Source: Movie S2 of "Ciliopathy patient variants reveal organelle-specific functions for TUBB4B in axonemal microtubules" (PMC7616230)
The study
The authors examine variants in TUBB4B found in people with ciliopathies, including primary ciliary dyskinesia, an airway disease of motile cilia. They use patient airway cells, cultured cell lines, mice, purified tubulin and structural work to ask how the variants act on microtubules and cilia.

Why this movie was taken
It is the healthy control, seen en face (looking down on the epithelium), for comparison with patient cultures. The cells are cultured nasal epithelium from a healthy female donor, with no patient variant. It is a single greyscale transmitted-light panel with no fluorescent marker, label, clock or scale bar. The methods describe high-speed video of ciliated cells at more than 500 frames per second with a 20X phase contrast objective at 37 °C, but do not say that this exact setup was used here. The caption gives 30 fps, probably the playback rate, so real time per frame is unknown. Scale not stated.

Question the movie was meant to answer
What do the cilia of a healthy nasal epithelial culture look like from above, and how, if at all, do they move?

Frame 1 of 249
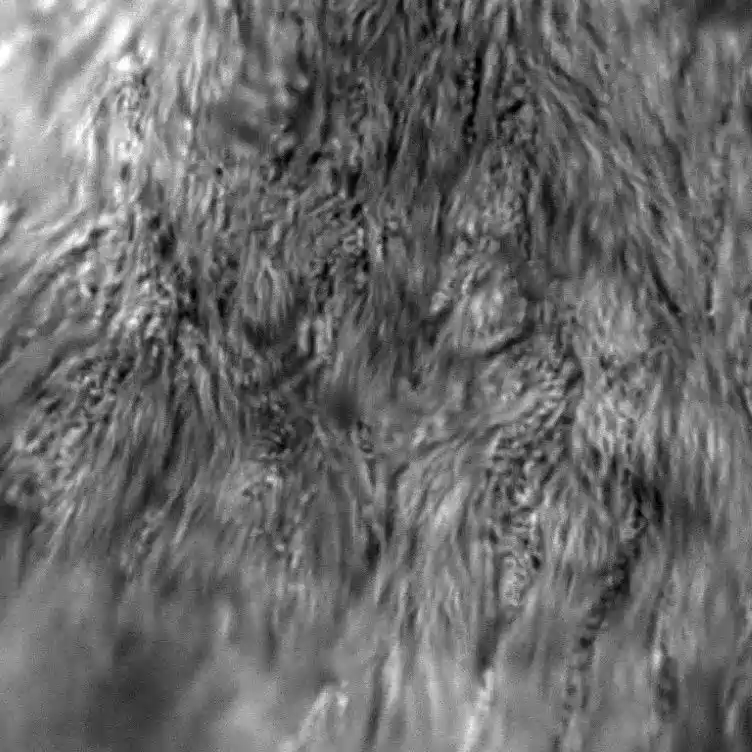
Nasal airway epithelium clears mucus with multiciliated cells, each typically bearing a couple of hundred motile cilia several micrometres long. Each cilium is built on an axoneme, nine microtubule doublets around a central pair, assembled from α/β-tubulin dimers. TUBB4B supplies one of the β-tubulins, so a faulty variant could leave cilia too few, too short or unable to bend properly. Normally, dynein arms slide neighbouring doublets against each other, and the axoneme converts that sliding into a fast power stroke and a bent recovery stroke. Basal bodies aligned within and between cells point the strokes the same way, so fluid moves in one direction. This healthy culture sets the reference for patient cells.

Here the apical surface carries a dense ciliary carpet: most cilia appear as fine, long strands lying roughly along one shared axis, fanning out in places, which suggests broadly aligned cells. In the grainy patches between, cilia are probably more upright and seen near end-on, perhaps at another phase of the beat. The few smooth areas may be non-ciliated cells, mucus or simply surface outside the focal plane. A single frame cannot show beating; the differing inclinations fit cilia caught mid-cycle, but static, tilted cilia could look similar.

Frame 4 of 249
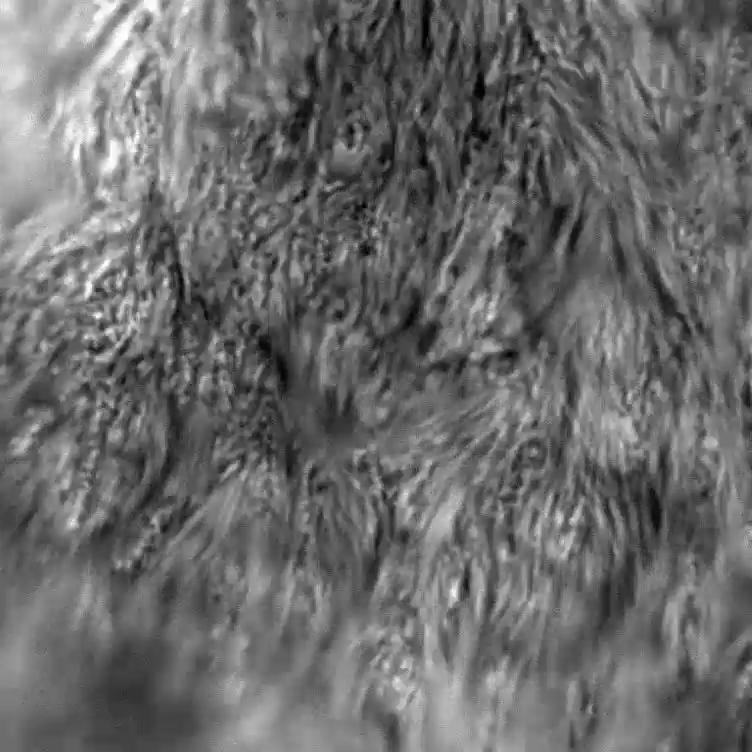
The cilia are moving: dynein-driven bending is re-tilting them within three frames, which makes static, tilted cilia an unlikely reading of the first view. Among the cells toward the left of the field, long strands largely give way to grainy texture, probably because shafts that lay flat have swung more upright and are now seen nearer end-on. Lower right of centre the opposite happens, as a grainy strip breaks up and strands lie across much of it. The smooth dark patch near the centre barely moves, so the cilia are bending over a stationary cell surface rather than the whole culture drifting.

Neighbouring patches are therefore at different beat phases. The grainy areas change progressively from frame to frame, as expected if phase is offset between cells. In other airway epithelia such offsets form metachronal waves, probably through fluid coupling, but this interval is too short to show a repeating wave, a full cycle, or which sweep is the power stroke.

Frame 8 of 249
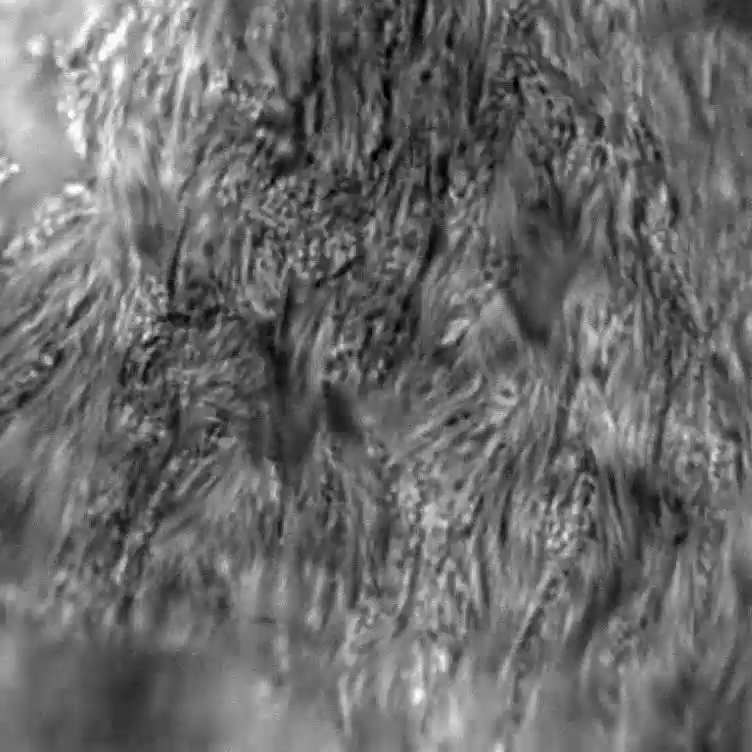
Dynein-driven bending carries the ciliary patches on through their strokes. Toward the left, cilia that were grainy and near end-on lie flat again as long strands; the grainy zone shrinks over several frames rather than vanishing at once. These cilia have gone from flat to upright to flat since the first frame, though whether they returned to their starting side or swung across to the other is unclear, so this need not be a full beat. In the upper right, fanned strands have become grainy, while the grainy patch left of centre tightens and shifts only slightly. This fits a phase offset between cells, but not yet a travelling wave.

As cilia part, smooth wedges open right of centre and beside the central patch. These are probably bare apical surface, perhaps of non-ciliated cells, that sweeping cilia alternately cover and expose. The central patch is therefore less fixed in outline than I suggested, though the culture still shows no obvious overall drift.

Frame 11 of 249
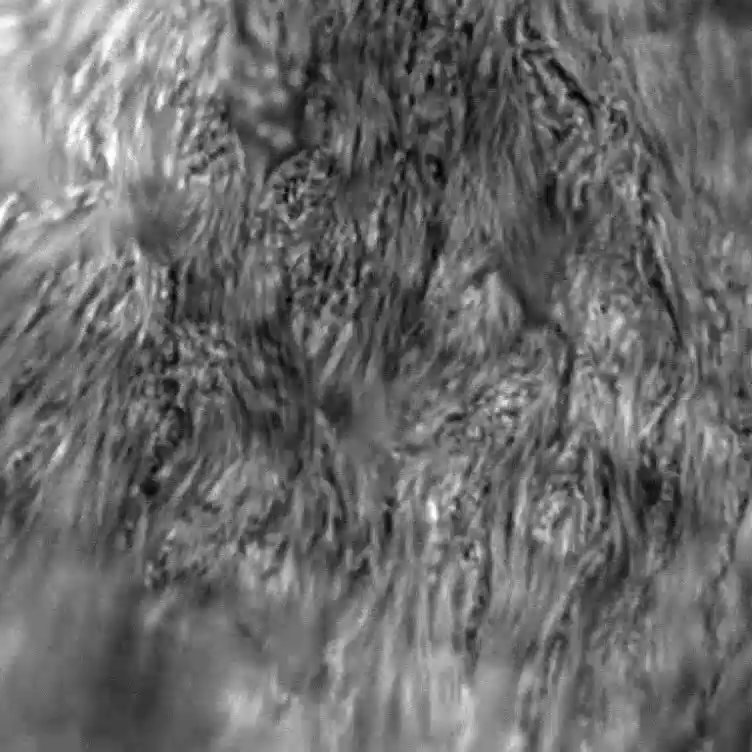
Dynein-driven strokes now sweep cilia back over surface they had just uncovered. The smooth wedge that had opened left of the central patch narrows frame by frame until strands from its left flank cover it. The small dark patch just to its right is partly overlain, then reappears in the same place, with smooth surface opening beside it. This supports the idea that the gaps are a fixed apical surface alternately hidden and exposed by moving cilia, rather than mucus drifting past.

Neighbouring cilia are at other points in their stroke. Right of centre, fanned strands turn grainy over successive frames, probably as shafts rise toward end-on, and strands begin to close over the smooth wedge above them. Toward the upper left, by contrast, a gap widens and shows a few blurred bright spots, perhaps out-of-focus ciliary tips or surface relief. Opening and closing side by side again fits phase-offset beating, but no patch has yet completed a clearly identifiable cycle.

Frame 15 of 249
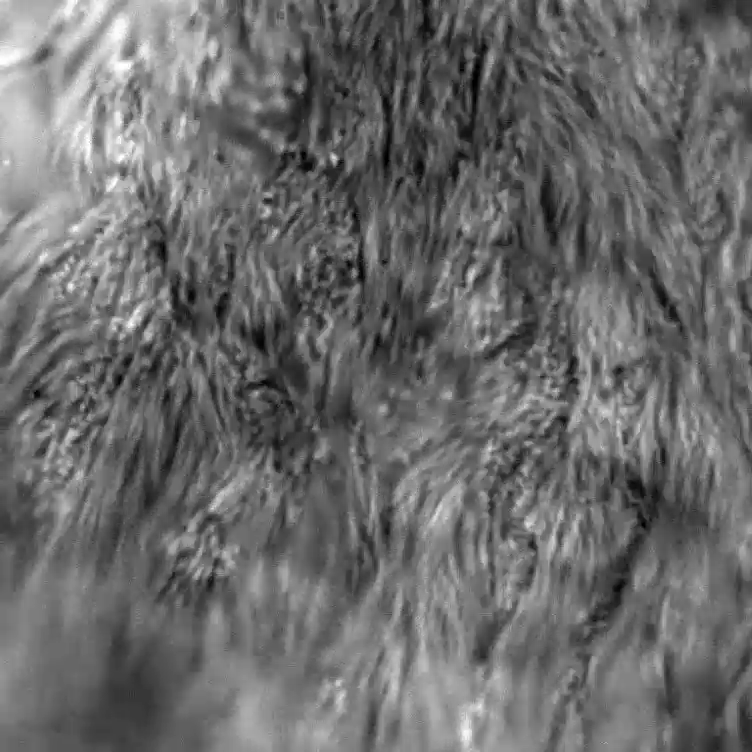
Phase-offset bending continues across the epithelium, and one region shows a hint of phase passing from cell to cell. In the upper right, shafts that had risen toward end-on now lie flat as long, fanned strands, while fainter grain appears farther toward that edge. That outward shift would fit a metachronal wave, but one passage cannot establish it.

Lower right, cilia in a grainy whorl tip over into strands, and a dark oblique cleft widens and lengthens beside them. It probably opens because neighbouring tufts bend apart, perhaps along a cell border. Meanwhile cilia close over the smooth wedge right of centre and the gap at left, over several frames rather than in one flick.

Cilia parting near the dark central patch expose blurred bright spots like those in the upper-left gap, where the spots stay roughly in place. Surface relief, possibly microvilli, now seems likelier than ciliary tips.

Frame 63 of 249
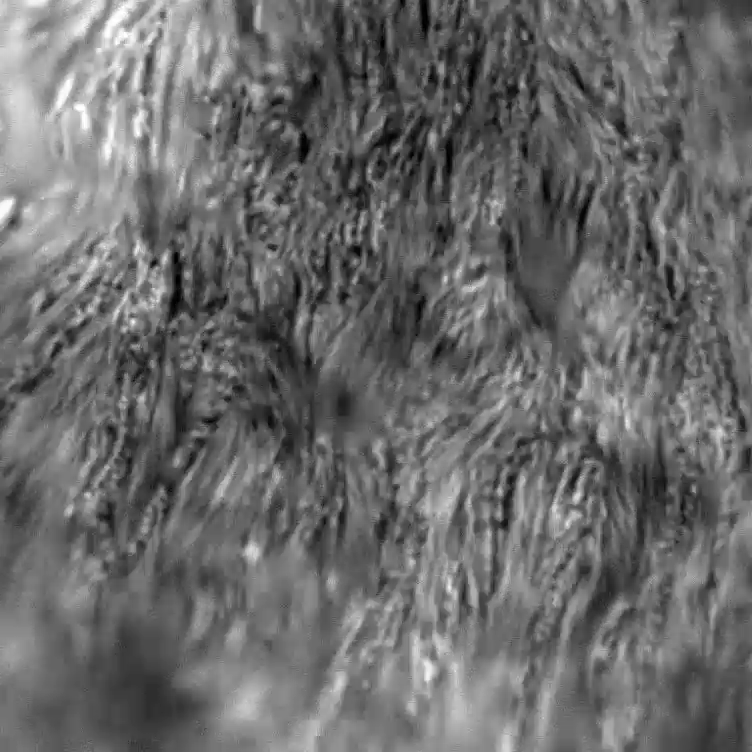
The multiciliated cells are now seen to repeat their strokes: dynein is cycling the same axonemes through bending and unbending about every 14 frames, the complete cycle earlier notes lacked. Right of centre, cilia leave a smooth wedge of apical surface exposed, close over it, then part again beside the same tufts. The lower-right cleft lengthens once per cycle too, but is longest about when the wedge is covered and only a short, blurred remnant when the wedge is wide. Over these cycles neighbouring cells therefore keep a repeatable phase offset, which suggests coordinated beating, though a travelling wave direction remains unproven.

The central dark patch and the upper-left bright spots recur beside the same cells, supporting fixed surface features rather than moving mucus. The whole field has begun to slide together, by a little over 1% of its height since frame 15; because the landmarks move as one, this is the culture shifting as a sheet, not cells changing places.

Healthy nasal cilia average about 10–13 Hz (PMC7545929). A 14-frame cycle would be about 2 Hz at 30 fps and about 36 Hz at 500 fps, so neither rate is likely to be the real one, and this movie cannot give a frequency.

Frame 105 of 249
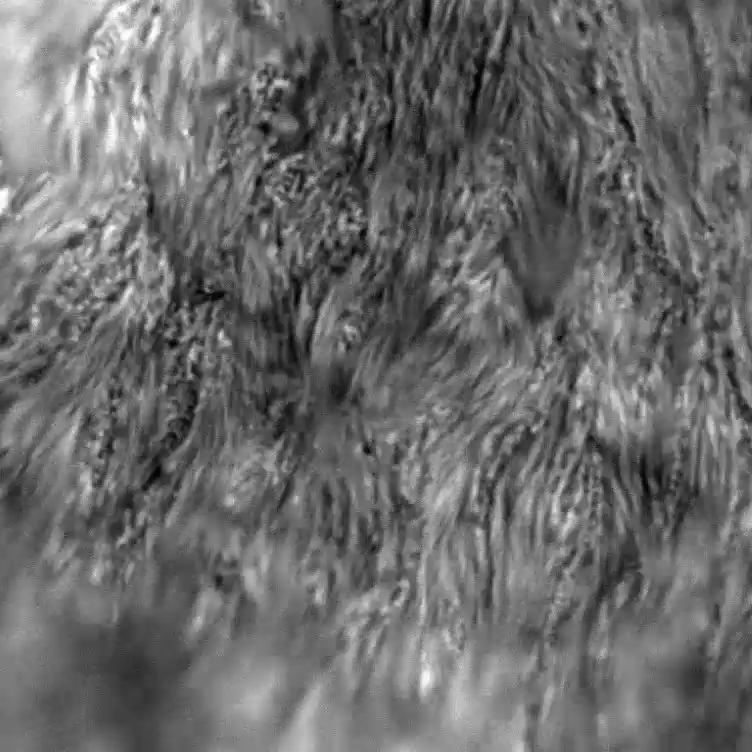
The multiciliated cells have kept beating for about three more cycles with no visible loss of cilia and no stalled patch. The wedge right of centre is exposed, narrows as cilia sweep in, and is open again about 14 frames later, so its period is essentially unchanged. The culture is still sliding slowly as one sheet, by slightly under 1% of the field height since frame 63; the central dark patch and upper-left bright spots travel with their neighbours, so they remain fixed features of the surface.

The repeat is not exact. With the wedge back near the same phase, cilia at the left form a grainy patch where strands lay one cycle earlier, and the rhythm of the left-flank tufts is weaker than before. Local rhythms probably vary slightly, as expected of cells coupled mainly through fluid rather than a shared pacemaker. The lower-right cleft is again longest while the wedge is covered, and persists in shortened form when the wedge is wide.

Upper left of centre, cilia stay grainy through most of the cycle. Grain there is thus not just a passing upright phase; local tilt or focus on ciliary tips may contribute.

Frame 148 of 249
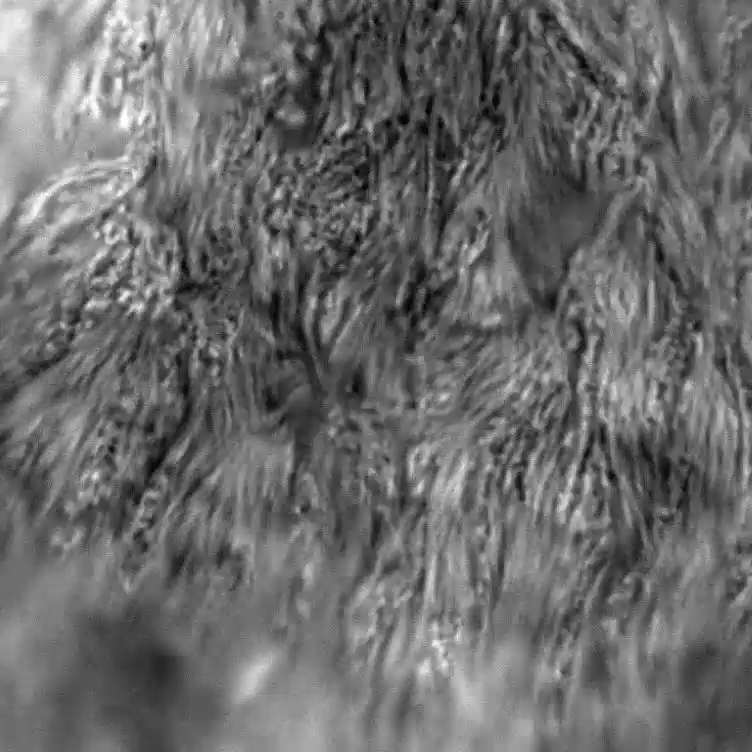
The epithelium is in the same beating state about three cycles on. Cilia still close over the wedge right of centre and part again within about 14 frames, with no tuft stalled or lost. Sustained rhythm like this needs axonemes that stay intact and dyneins kept supplied with ATP. The culture keeps sliding as one sheet, by slightly more than 1% of the field height since frame 105, without changing the beat or rearranging the cells.

Over these cycles the wedge is slightly asymmetrical in time: it takes about seven or eight frames to go from widest to covered and about five to seven to open fully again. Such a small difference does not reveal a fast power stroke, probably because two neighbouring tufts bound the gap and the view from above hides part of the bend. The lower-right cleft is again longest as the wedge becomes covered, so that phase offset has roughly held.

At the left, tufts pass from arched strands to grain around a dark corner that keeps its place relative to the cells around it. It may be a junction between cells, with anchored ciliary bases on either side. Cilia upper left of centre remain grainy throughout, which strengthens a lasting difference in tilt or focus there.

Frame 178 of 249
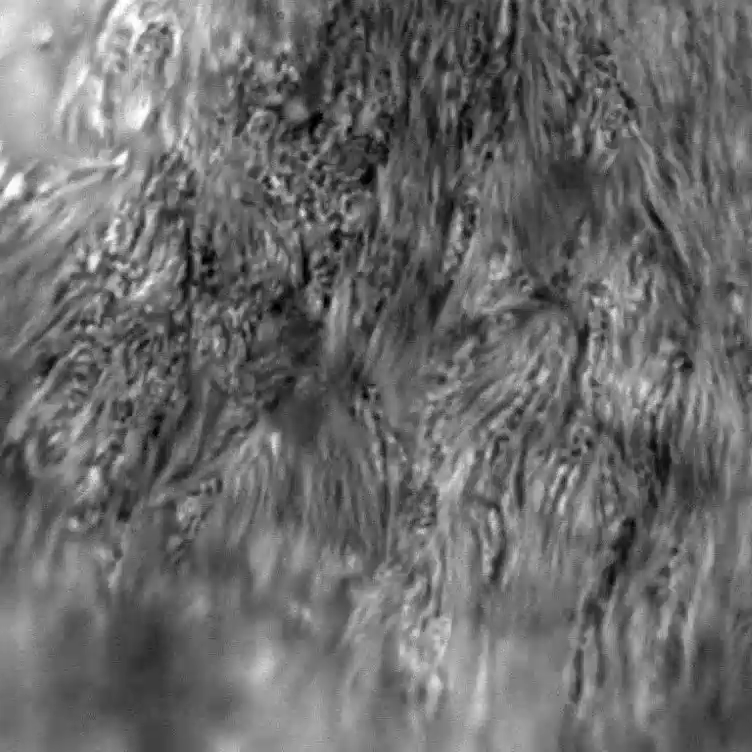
The epithelium is still beating about two cycles on, but the tufts around the wedge right of centre have loosened their pattern. The wedge still opens and closes in about 14 frames, yet it is exposed more briefly and strands stay across part of it for longer than before; no tuft has stalled or been lost. Cilia there probably keep their dynein-driven rhythm while neighbours fall slightly out of step, so that more of the surface is covered at any moment. The culture continues to slide as one sheet.

On the left flank, tufts below the upper edge lie flat together for about five to seven frames, then turn grainy within about a frame of one another. Cilia at the upper edge are grainy through most of the cycle, repeating that texture about every seven frames rather than once per beat, so they cannot be said to start first. Nothing here yet amounts to a wave travelling down the flank, and the direction of flow stays unknown.

Beside the dark corner, tufts facing each other across a line that moves with the tissue differ in phase, one flat while the other is grainy. That strengthens the reading of a cell border, although no junction is labelled.

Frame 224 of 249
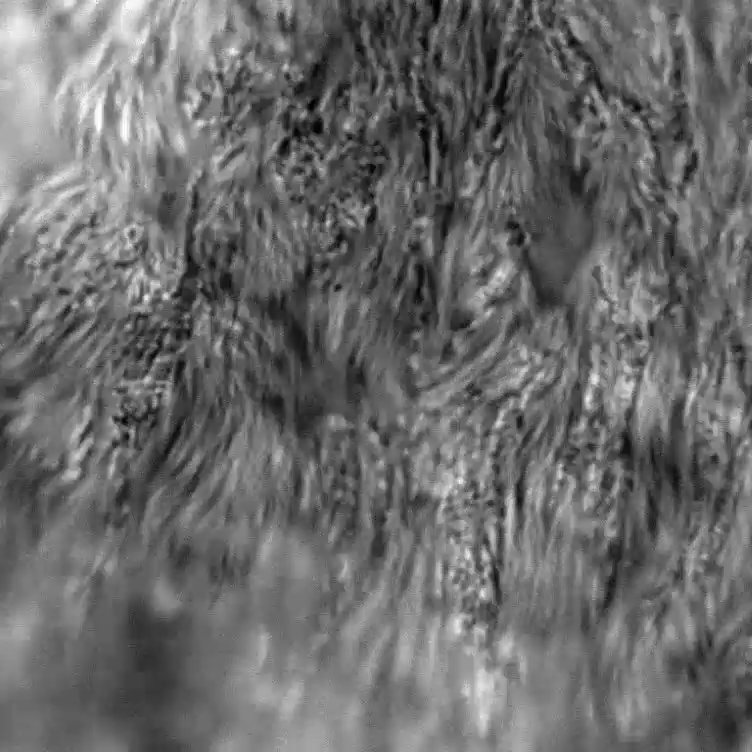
The epithelium is still beating about three cycles on, with no tuft lost or stalled. In the latest cycle the wedge right of centre narrows, closes and reopens in about 14 frames, but ends wider than it began, so dynein-driven cycles repeat closely rather than exactly. The slow slide of the whole culture has stopped and very slightly reversed.

What has changed is who leads. Below the dark corner, tufts on the central side now turn grainy about one to three frames before those facing them across the border; in the first hundred frames they followed by about three to five. The wedge tufts have likewise moved ahead of the left flank by about three or four frames, roughly a quarter of a cycle, since about frame 160. Phase offsets between neighbouring cells are therefore not locked. In zebrafish nose, cilia also synchronise only locally, in patches that differ in frequency (PMC9940908).

Within the left-hand tufts, bending reaches the side nearest the border about one or two frames after the outer side, a short phase gradient. It could be a small metachronal patch, but the upper-edge cilia are grainy too often to be placed at its start, and neither a culture-wide wave nor the direction of fluid transport is shown.

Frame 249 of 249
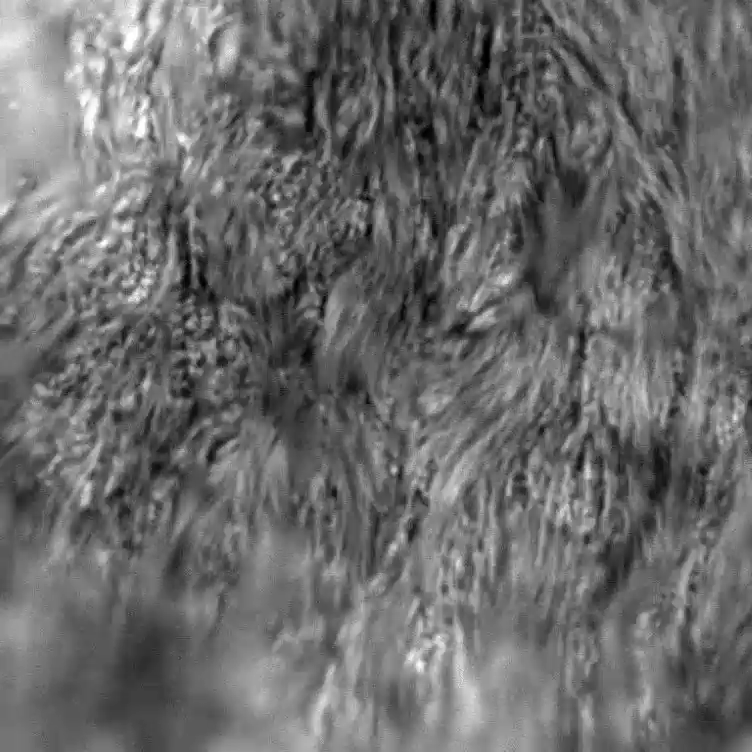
The multiciliated cells end the movie still beating steadily: about 14 frames apart, cilia on the left flank return to nearly the same grainy pattern and the wedge right of centre to a similar opening, with no tuft visibly stalled or lost. The lower-right cleft now stays long while the wedge is covered and into its reopening, about four frames later relative to the wedge than around frame 100. That fits the slow change in phase between neighbouring tufts rather than a fixed offset.

On the left flank, the tufts below the upper edge lie flat while grain appears just below the dark corner on its central side, then in the left-hand tufts a few frames later. The upper-edge tuft is grainy for most of this cycle, so it does not mark where bending begins. Because the central side followed rather than led early in the movie, this order is a passing phase relation between cells, perhaps set by weak fluid coupling, and not a stable wave direction.

The healthy reference is therefore a dense carpet of locally aligned, persistently beating cilia whose neighbours share nearly, but not exactly, the same rhythm, as expected of sound axonemes. Beat frequency and mucus transport remain unmeasured, and TUBB4B's role needs the patient comparison.

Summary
Multiciliated cells of a healthy nasal epithelium move fluid by bending many cilia together. In each axoneme, dynein slides microtubule doublets built from tubulins, probably including TUBB4B (mouse airway cilia are severely shortened without Tubb4b, PMC10820790), and fixed linkages turn that sliding into a beat. The carpet is already dense in frame 1, and by frame 4 shafts are re-tilting. Flat strands turn grainy, probably as cilia rise toward end-on, then lie flat again. Cilia expose a smooth wedge of apical surface by frame 8 and cover it again by frame 15. The cycle lasts about 14 frames and persists to frame 249, about 18 cycles, or 8 s of playback. Real time is unknown. Neighbouring tufts beat out of step, and the offsets wander over the movie: around frames 150–200 the wedge tufts move ahead of the left flank by about a quarter of a cycle. From about frame 30 to 175 the whole culture also slides as one sheet, by about 4% of the field height, then stops.

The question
Seen from above, the cilia of this healthy culture form a dense, locally aligned carpet that beats persistently and rhythmically. Frame 1 shows the carpet, frames 4–15 show bending, and frames 49–63 and later pairs 14 frames apart show repetition. Regions in focus share a period of about 13–15 frames, and none visibly stalls. The movie answers clearly what the cilia look like and whether they move. It answers only partly how: this view hides much of the bend, so power and recovery strokes cannot be separated, and frequency, ciliary length and mucus transport are unmeasured. It gives no stable wave direction either, although the paper's caption describes the healthy side view as a coordinated metachronal beat. It says nothing directly about TUBB4B without the patient cultures; the en-face patient movie shows mostly bare surface with scattered short cilia.

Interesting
1. Neighbouring tufts do not keep a locked phase. Cilia on the central side of the left-hand border follow those facing them by about three to five frames in the first hundred frames, then lead by one to three after about frame 180. Periods range from about 13 frames in the upper right to about 15 upper left of centre. This could be weak coupling between cells with slightly different rhythms, as in the local frequency patches of zebrafish nose (PMC9940908). I am confident of the changing order, less so of the cause. Longer high-speed recordings with phase maps, repeated at raised viscosity to strengthen coupling, would test it.

2. The slide carries the central dark patch, the upper-left bright spots, the wedge and the cleft by nearly the same distance, while the beat period stays similar. That excludes cell rearrangement as the main cause. Stage movement or a loose culture sheet, perhaps pushed by its own cilia, remain possible. Recording with a fixed mark on the dish, then stopping the beat, would separate them.

3. Cilia upper left of centre stay grainy through most cycles (for example frames 11, 178 and 249), with a weak rhythm near 15 frames. They may stand more upright, beat with smaller amplitude, or be focused at their tips. I am confident the texture persists, but unsure why. Focal stacks with high-speed imaging, then staining of basal feet and axonemes in the same cells, could distinguish these.

